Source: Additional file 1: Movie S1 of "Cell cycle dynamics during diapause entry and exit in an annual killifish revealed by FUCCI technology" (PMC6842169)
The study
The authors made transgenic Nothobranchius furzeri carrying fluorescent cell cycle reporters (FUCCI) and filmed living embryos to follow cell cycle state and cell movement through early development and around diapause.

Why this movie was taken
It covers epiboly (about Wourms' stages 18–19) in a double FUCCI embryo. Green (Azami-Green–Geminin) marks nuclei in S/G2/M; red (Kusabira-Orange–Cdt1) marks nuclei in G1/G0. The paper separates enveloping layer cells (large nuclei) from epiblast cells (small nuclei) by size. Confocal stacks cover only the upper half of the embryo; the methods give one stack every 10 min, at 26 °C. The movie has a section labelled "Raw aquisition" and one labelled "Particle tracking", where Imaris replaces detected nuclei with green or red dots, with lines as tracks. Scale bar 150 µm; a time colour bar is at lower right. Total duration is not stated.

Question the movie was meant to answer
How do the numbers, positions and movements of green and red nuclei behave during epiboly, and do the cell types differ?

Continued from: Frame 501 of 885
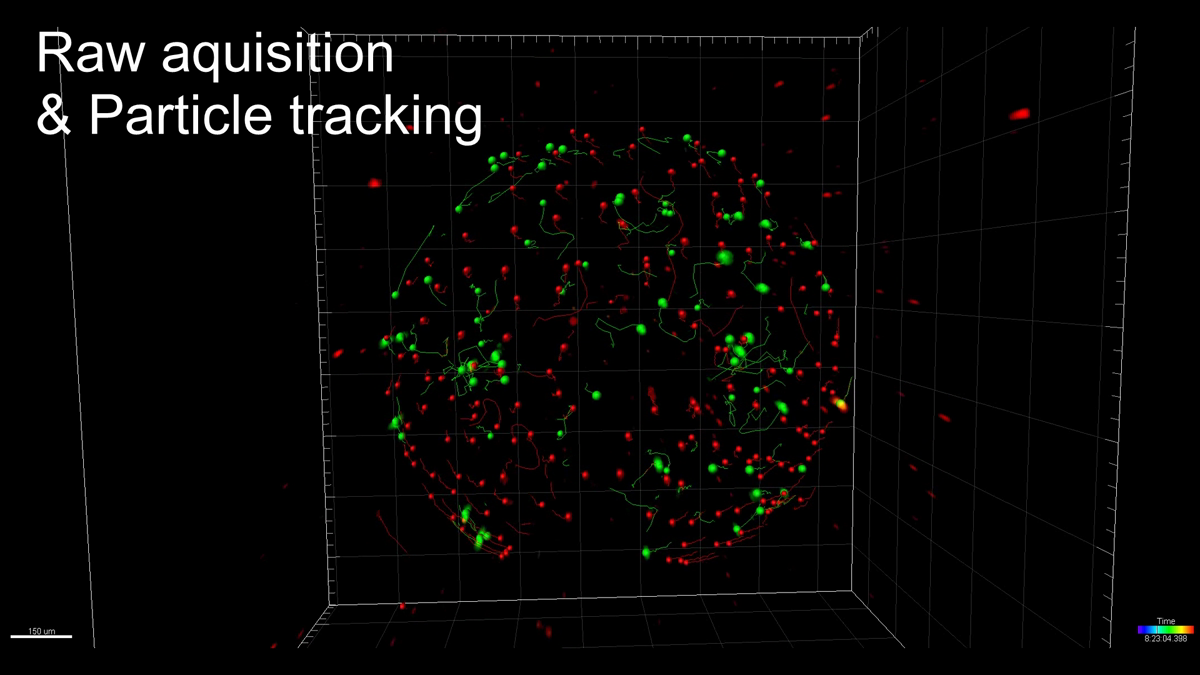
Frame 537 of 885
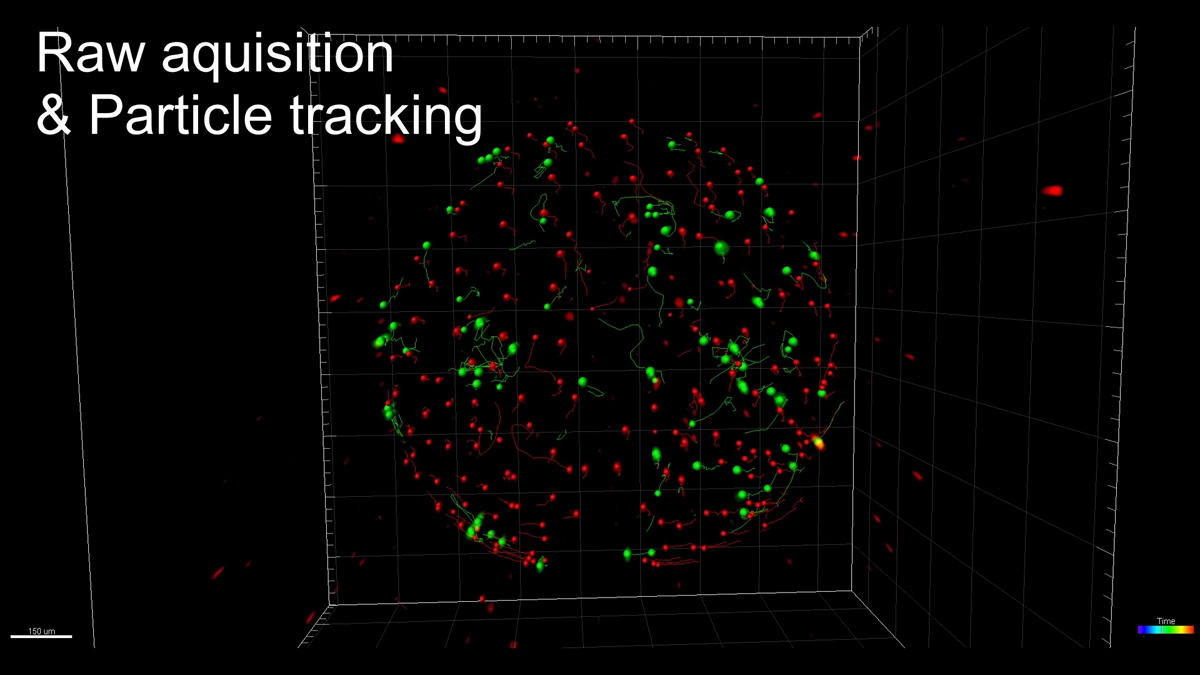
The blastoderm appears to be closing over the yolk from both sides. Small Cdt1-positive nuclei on the two lower flanks, probably epiblast, move toward each other along the margin on parallel tracks, with a large Geminin-positive nucleus advancing on one side. The nucleus-free gap between the leading Cdt1-positive nuclei shrinks by roughly a third. Both cycle states therefore take part, as expected if yolk-anchored EVL is pulled vegetally and deep cells follow or are carried along, though no force is visible here.

The former crest glider stays broad and diffuse and now moves little. Two other EVL-like nuclei below it, both Geminin-positive, pass each other in opposite directions, one gliding about 100 µm. A connected epithelium would not let cells slip past one another so freely, so the nuclei may lie in different layers or move within very broad cells. A further large nucleus on the opposite flank has just become broad. Both Geminin-rich groups persist, loosened and still exchanging neighbours.

Outside specks turn by about 10°, but the nuclei do not follow, so the envelope probably turns around the embryo. A bright double-signal spot at the rim turns with the specks, making it more likely autofluorescent material than a G1/S cell.

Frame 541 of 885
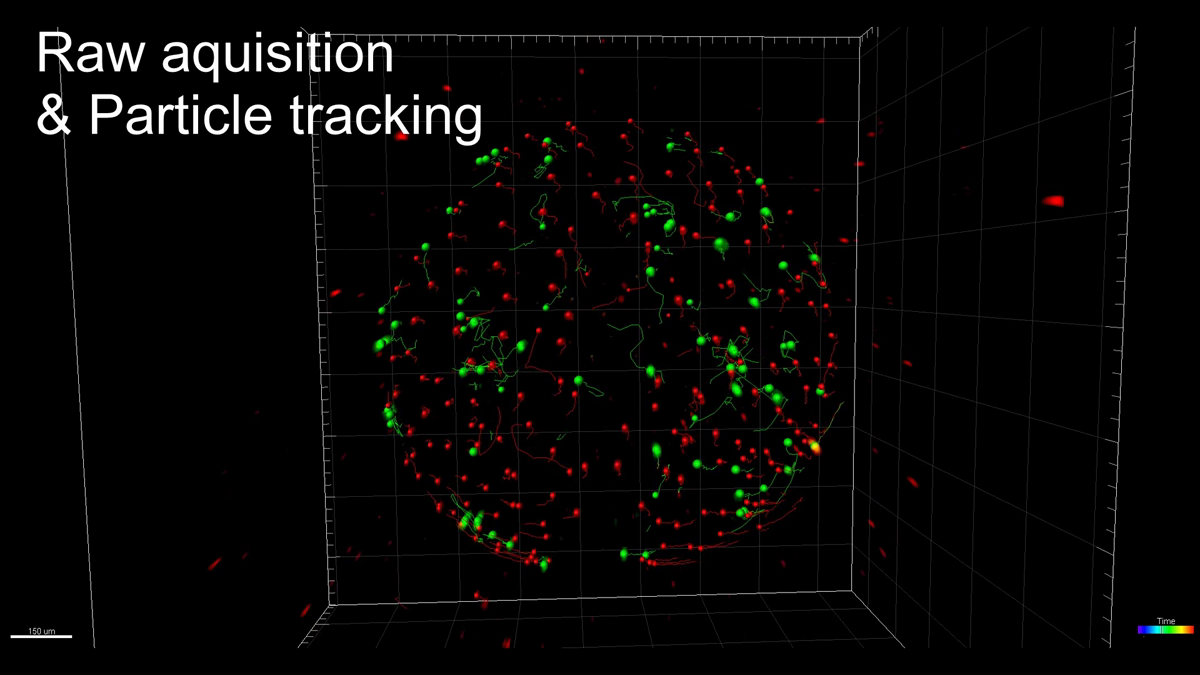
The blastoderm edges keep converging on the yolk over roughly one imaging step. A leading Geminin-positive nucleus on each lower flank advances about 5–15 µm toward its counterpart, narrowing the space between them by nearly a tenth. Small Cdt1-positive nuclei beside them make similar small inward steps. The two sides move in opposite directions while outside specks keep turning one way, so rotation cannot account for the closure. The EVL-like nuclei near the crest barely move.

In the Geminin-rich group on one flank, two small Geminin-positive spots appear beside a larger nucleus and another is lost nearby. A further Geminin-positive spot appears below the group, possibly a cell entering S phase. Yet faint Cdt1-positive nuclei already visible have only now been given dots, so detection clearly fluctuates at this timescale and such single gains or losses are weak evidence for cell cycle transitions. This flicker of a few nuclei is small beside the fall in Geminin-positive nuclei over earlier hours, so the overall thinning is not explained by it.

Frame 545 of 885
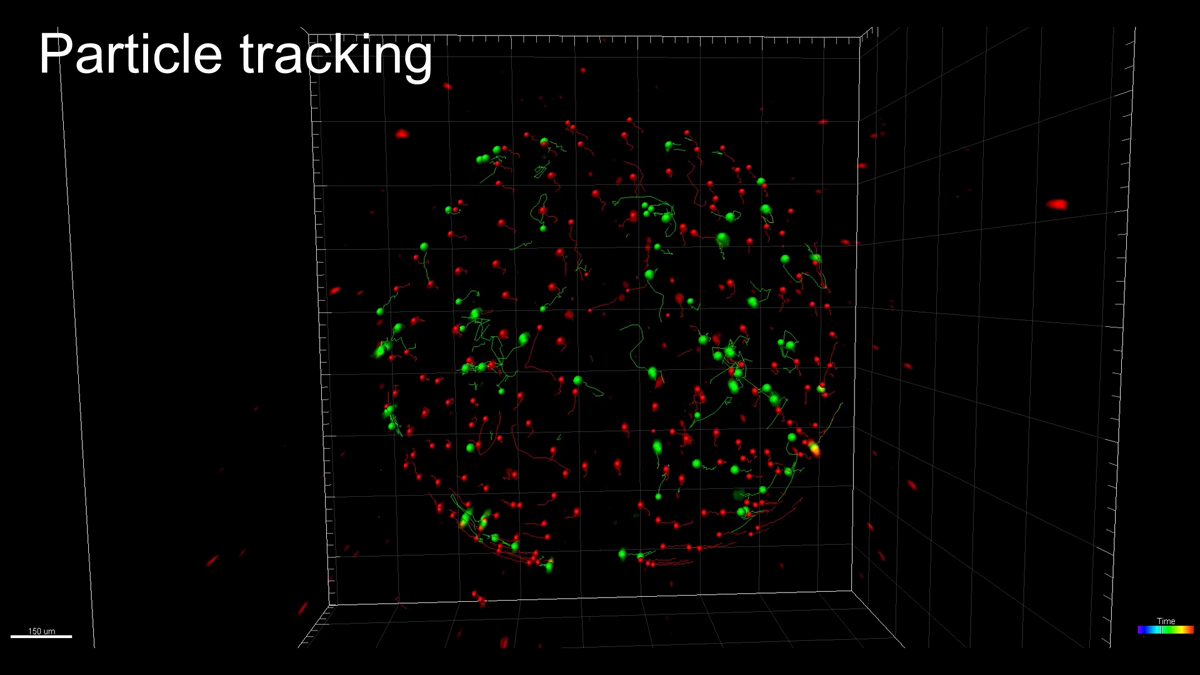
The blastoderm margin keeps closing over about one imaging step. The leading Geminin-positive nucleus on one lower flank advances roughly 10–15 µm and its counterpart about half that, so the space between them narrows by about another tenth. That is a second consecutive step at a similar pace, which favours sustained closure over jitter, and the unequal advances could include a small shared drift. The large EVL-like nuclei near the crest move little.

Geminin readings remain less stable. In one flank group, a small Geminin-positive spot next to a larger nucleus is lost or merges with it. Near the opposite lower margin, a nucleus loses its dot, leaving a broad, dim Geminin signal. APC/C-driven Geminin destruction could dim it, but no daughters are visible and a missed detection alone could unmask the blur. A Geminin-positive nucleus on that flank now carries mixed signal, as at G1/S, although overlapping cells are as likely. The caption now promises tracking alone, yet some raw signal still shows.

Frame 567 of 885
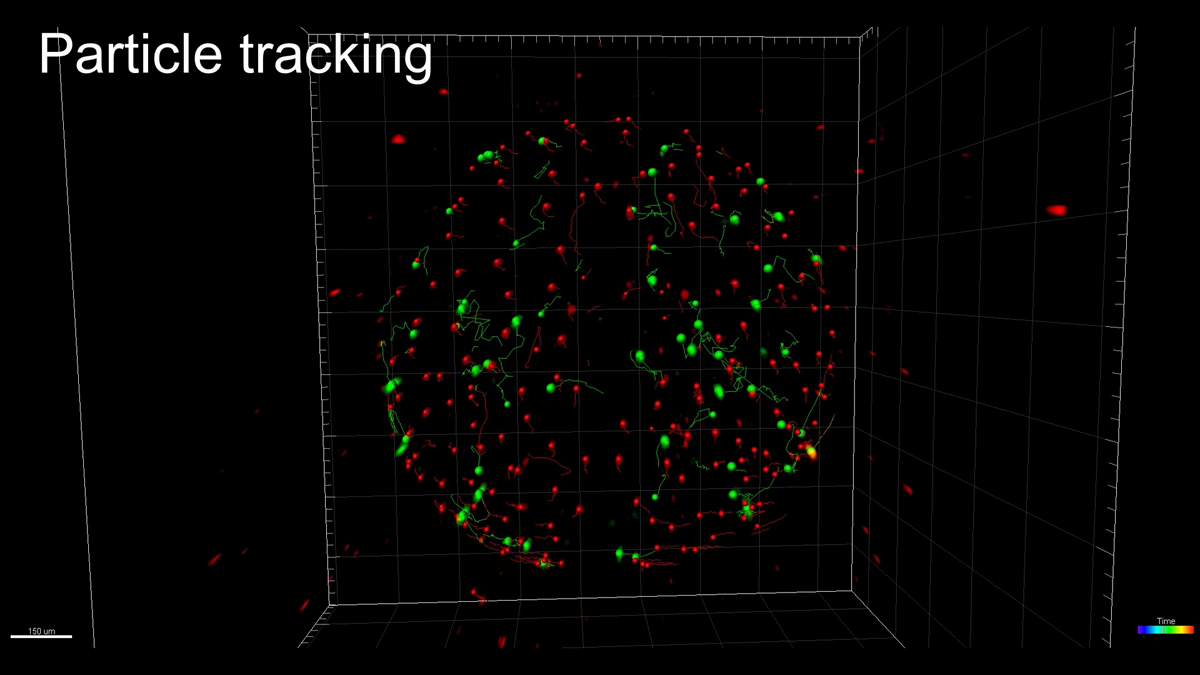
Tissue flow is now strong along the flanks, while closure at the leading edge continues more slowly. Over nearly an hour, two large, probably EVL nuclei on one flank slide roughly 80–90 µm marginward on near-parallel tracks, keeping Geminin. Outside specks shift far less, so drift cannot explain this; a connected epithelium pulled vegetally would fit. One Geminin-positive leader barely advances and its counterpart loses its dot, but the Cdt1-positive nuclei beside them still draw together, narrowing their gap by about a fifth.

The swollen nucleus near the crest, broad for about 4 h, fades and then disappears in the last 20 min, leaving no visible daughters and no new Cdt1-positive nucleus. Geminin destruction at the end of a very long mitosis fits; extrusion or death would also remove it. The broad nucleus on one flank also fades away.

On that flank, the Geminin-rich group loosens into a string spreading toward the crest, so its cells disperse without leaving S/G2/M. Above the crest, one large Geminin-positive nucleus travels away from a cluster of small ones, which vanish near a Cdt1-positive nucleus; mitotic exit, overlap or missed detection are equally plausible.

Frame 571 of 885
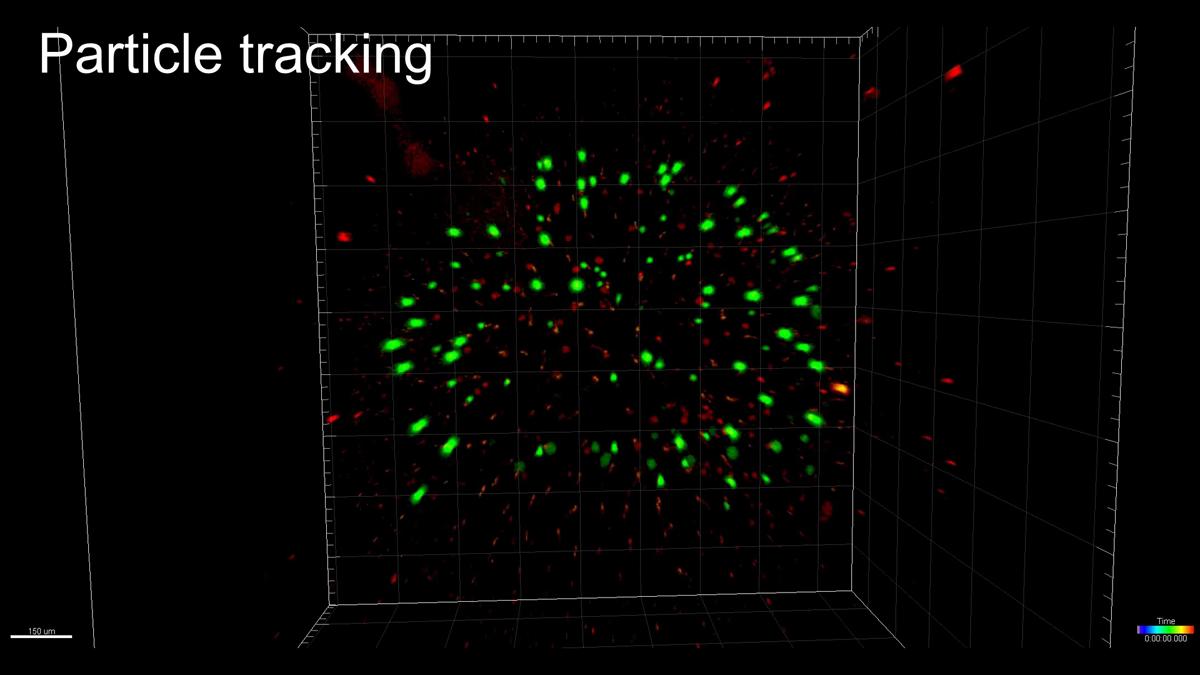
The embryo has not changed suddenly: the clock is back at zero, so the Geminin-positive nuclei that seem to appear, and the thin Cdt1-channel streaks that return, belong to the starting state.

Set against the end of the run, that state summarises epiboly. The Geminin-positive cells initially stop well short of the lower margin, and by the end some lie about 150 µm farther marginward, with Cdt1-positive epiblast beside them. This net gain supports vegetal spreading better than any single step did. Geminin-positive cells also look fewer at the end, fitting a shift toward G1/G0, although comparing raw signal with dots makes the numbers unreliable. Outside specks differ by about 20°, so envelope rotation accumulates but does not explain the spread.

The broad, dim Geminin-positive nuclei line up along the starting margin. I earlier considered only early S phase or depth; their size and position also allow yolk syncytial nuclei, a guess without a layer marker.

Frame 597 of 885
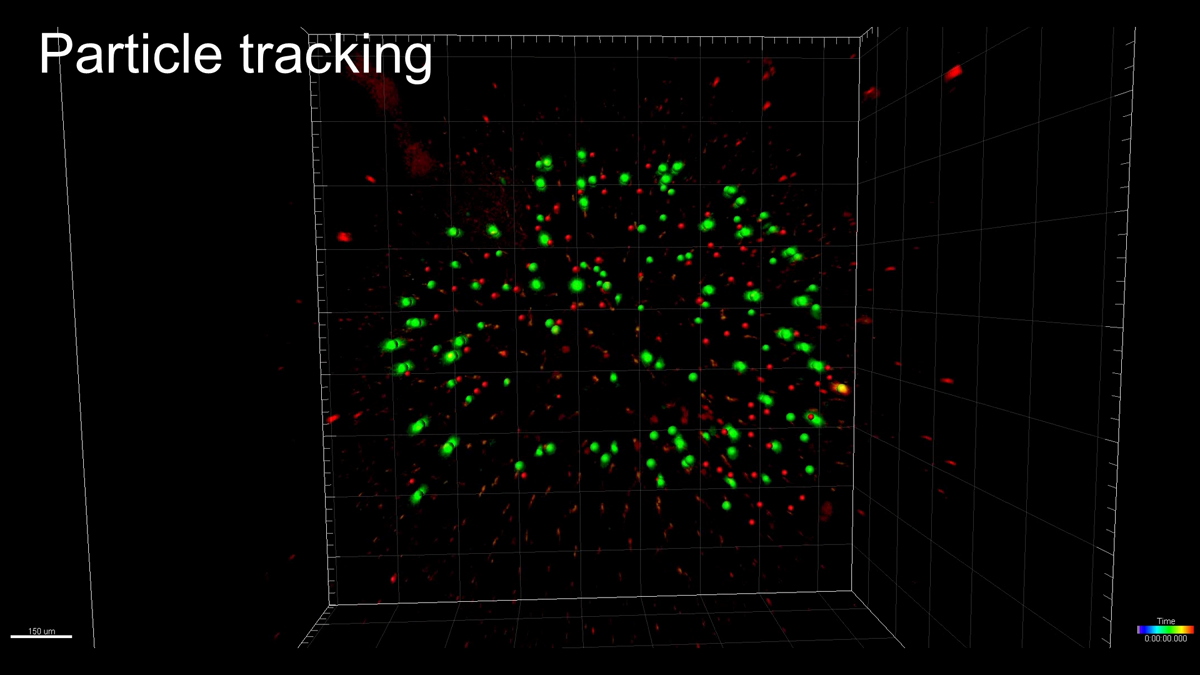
The embryo has not changed: the clock stays at zero, every nucleus keeps its place, and the sudden round signals are the tracking dots returning over the raw nuclei.

Seeing the same cells with and without dots tests earlier readings. One large Geminin-positive flank nucleus, probably EVL, gains a Cdt1 dot at its centre, yet its raw signal just before shows only Geminin. A small G1/G0 epiblast cell above or below it explains this better than a G1/S transition, so I give less weight to mixed centres seen under dots, including my earlier G1/S candidate.

The starting census is also imperfect. Several rounded Cdt1-positive nuclei near the lower margin get no dot, so G1/G0 cells are probably undercounted there. The broad, dim Geminin-positive nuclei along that margin do get dots, so any yolk syncytial nuclei among them would be counted as cycling blastoderm cells.

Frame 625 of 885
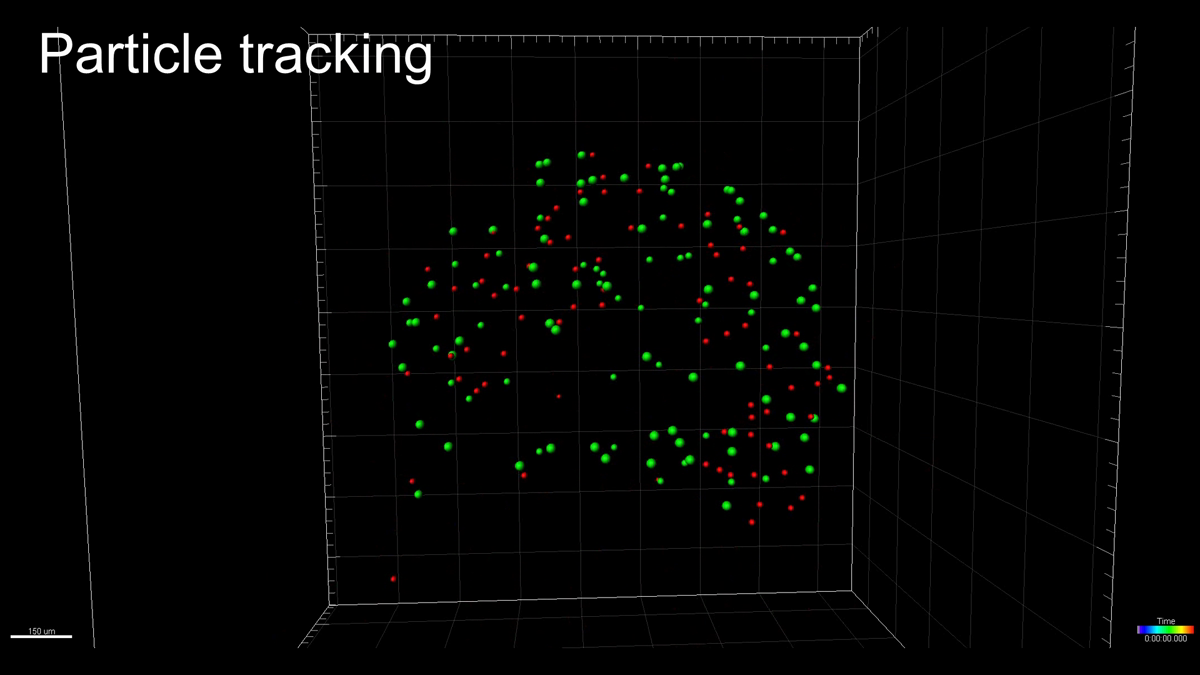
The embryo has not advanced: the clock still reads zero and every dotted nucleus keeps its place. Only the raw signal has been removed, so the vanished Geminin halos and Cdt1-channel streaks are not reporter degradation.

The detected cells alone show that cycle states intermingle but unevenly, with about 105 Geminin-positive and 75 Cdt1-positive nuclei. Cdt1-positive (G1/G0) nuclei are frequent along the flanks and around the crest, yet sparse in a band above the lower margin, where mostly Geminin-positive nuclei are detected. Missed Cdt1 nuclei could exaggerate that gap.

Geminin dots clearly vary in size, while Cdt1 dots are nearly all small. If dot size follows nuclear size, this fits EVL mainly in S/G2/M and epiblast in both states. Perspective and detection settings could contribute.

The flank nucleus with a mixed centre is now seen as two overlapping dots, supporting separate cells over G1/S. The suspected autofluorescent rim spot still counts as Geminin-positive, and one isolated Cdt1 dot far below the cap is probably false too.

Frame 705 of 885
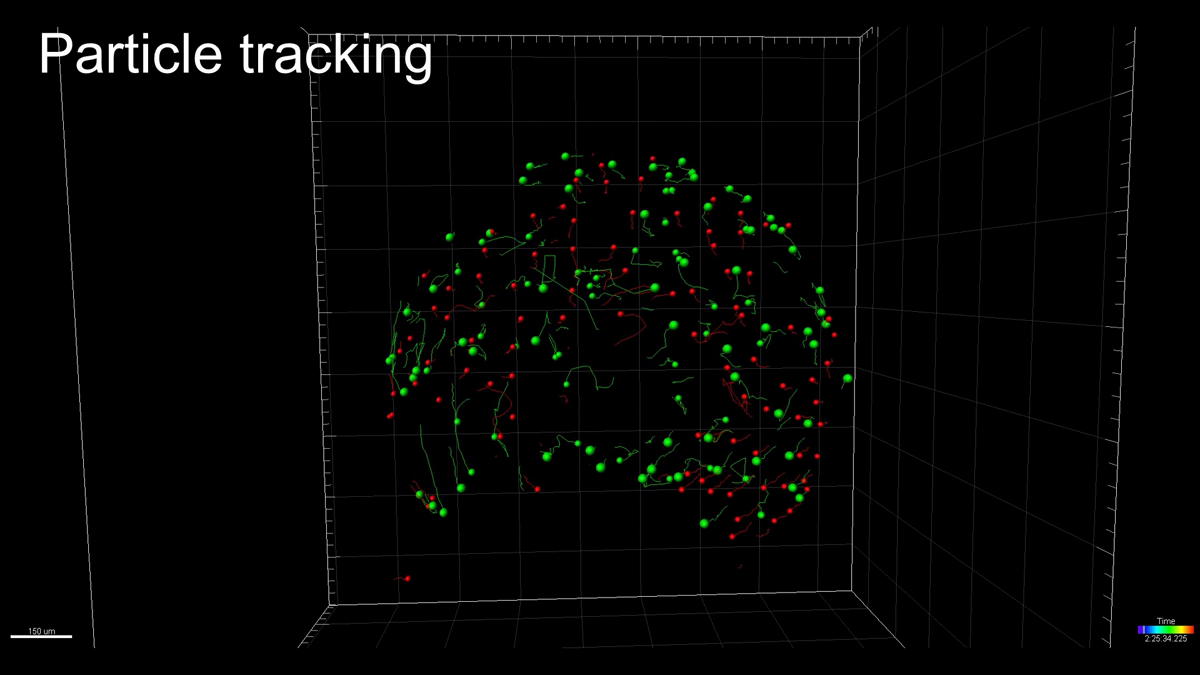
The same epiboly run now repeats to about 2 h 25 min as tracks alone, so this re-tests earlier readings rather than showing later development. The flank EVL stream holds up: two large Geminin-positive nuclei travel very roughly 200 µm marginward, mostly in the first two hours, and close up on a leader that advances far less. Epiblast cells on the opposite lower flank, mainly Cdt1-positive, leave nearly parallel tracks toward the same pole. In the interior, Cdt1-positive nuclei follow long loops, so G1/G0 cells can either stream or wander, depending on place.

Detected Cdt1-positive nuclei rise from about 75 to 91 while Geminin-positive ones fall from about 105 to 98, the beginning of a shift toward G1/G0.

Geminin-positive nuclei along the near margin only shift sideways. Crest Geminin-positive nuclei drift about 30–40 µm in the rotational sense of the outside speck, but Cdt1-positive nuclei around the embryo show almost no net turning, so this is local EVL motion rather than rotation of the embryo. The rectangular Geminin tracks remain probable linking errors.

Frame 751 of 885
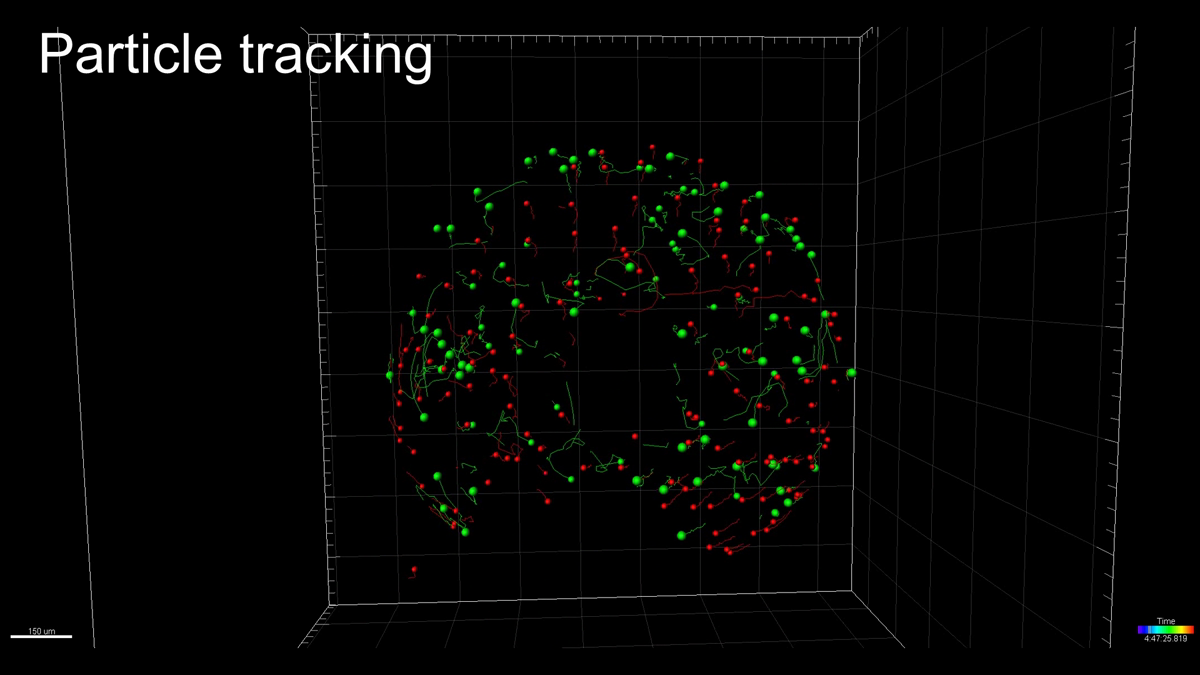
Over about 2 h 20 min the blastoderm margin keeps closing slowly while the detected population shifts toward G1/G0. The gap between the leading Geminin-positive nuclei on the two lower flanks narrows by roughly a sixth, gradually rather than in one burst. Parallel tracks of Cdt1-positive nuclei, probably epiblast, point the same way, and opposing motion rules out rotation alone.

Dots are now compared with dots: Cdt1-positive nuclei rise from about 91 to 125, while Geminin-positive ones fall from about 98 to 89. Along the near margin, several Geminin-positive nuclei disappear during the first half and only a few remain. Most of these are the broad, dim nuclei of the starting margin, whose raw signal faded gradually in place over hours, unlike the sudden losses of swollen EVL nuclei. Slow fading suits nuclei leaving the cycle, possibly yolk syncytial ones, or sinking from view better than mitosis.

On one flank, Geminin-positive nuclei gather into a tight row, then loosen obliquely toward the crest. Convergence explains this better than synchronous division, since Geminin persists in the group, although one large nucleus there breaks into several Geminin-positive bodies.

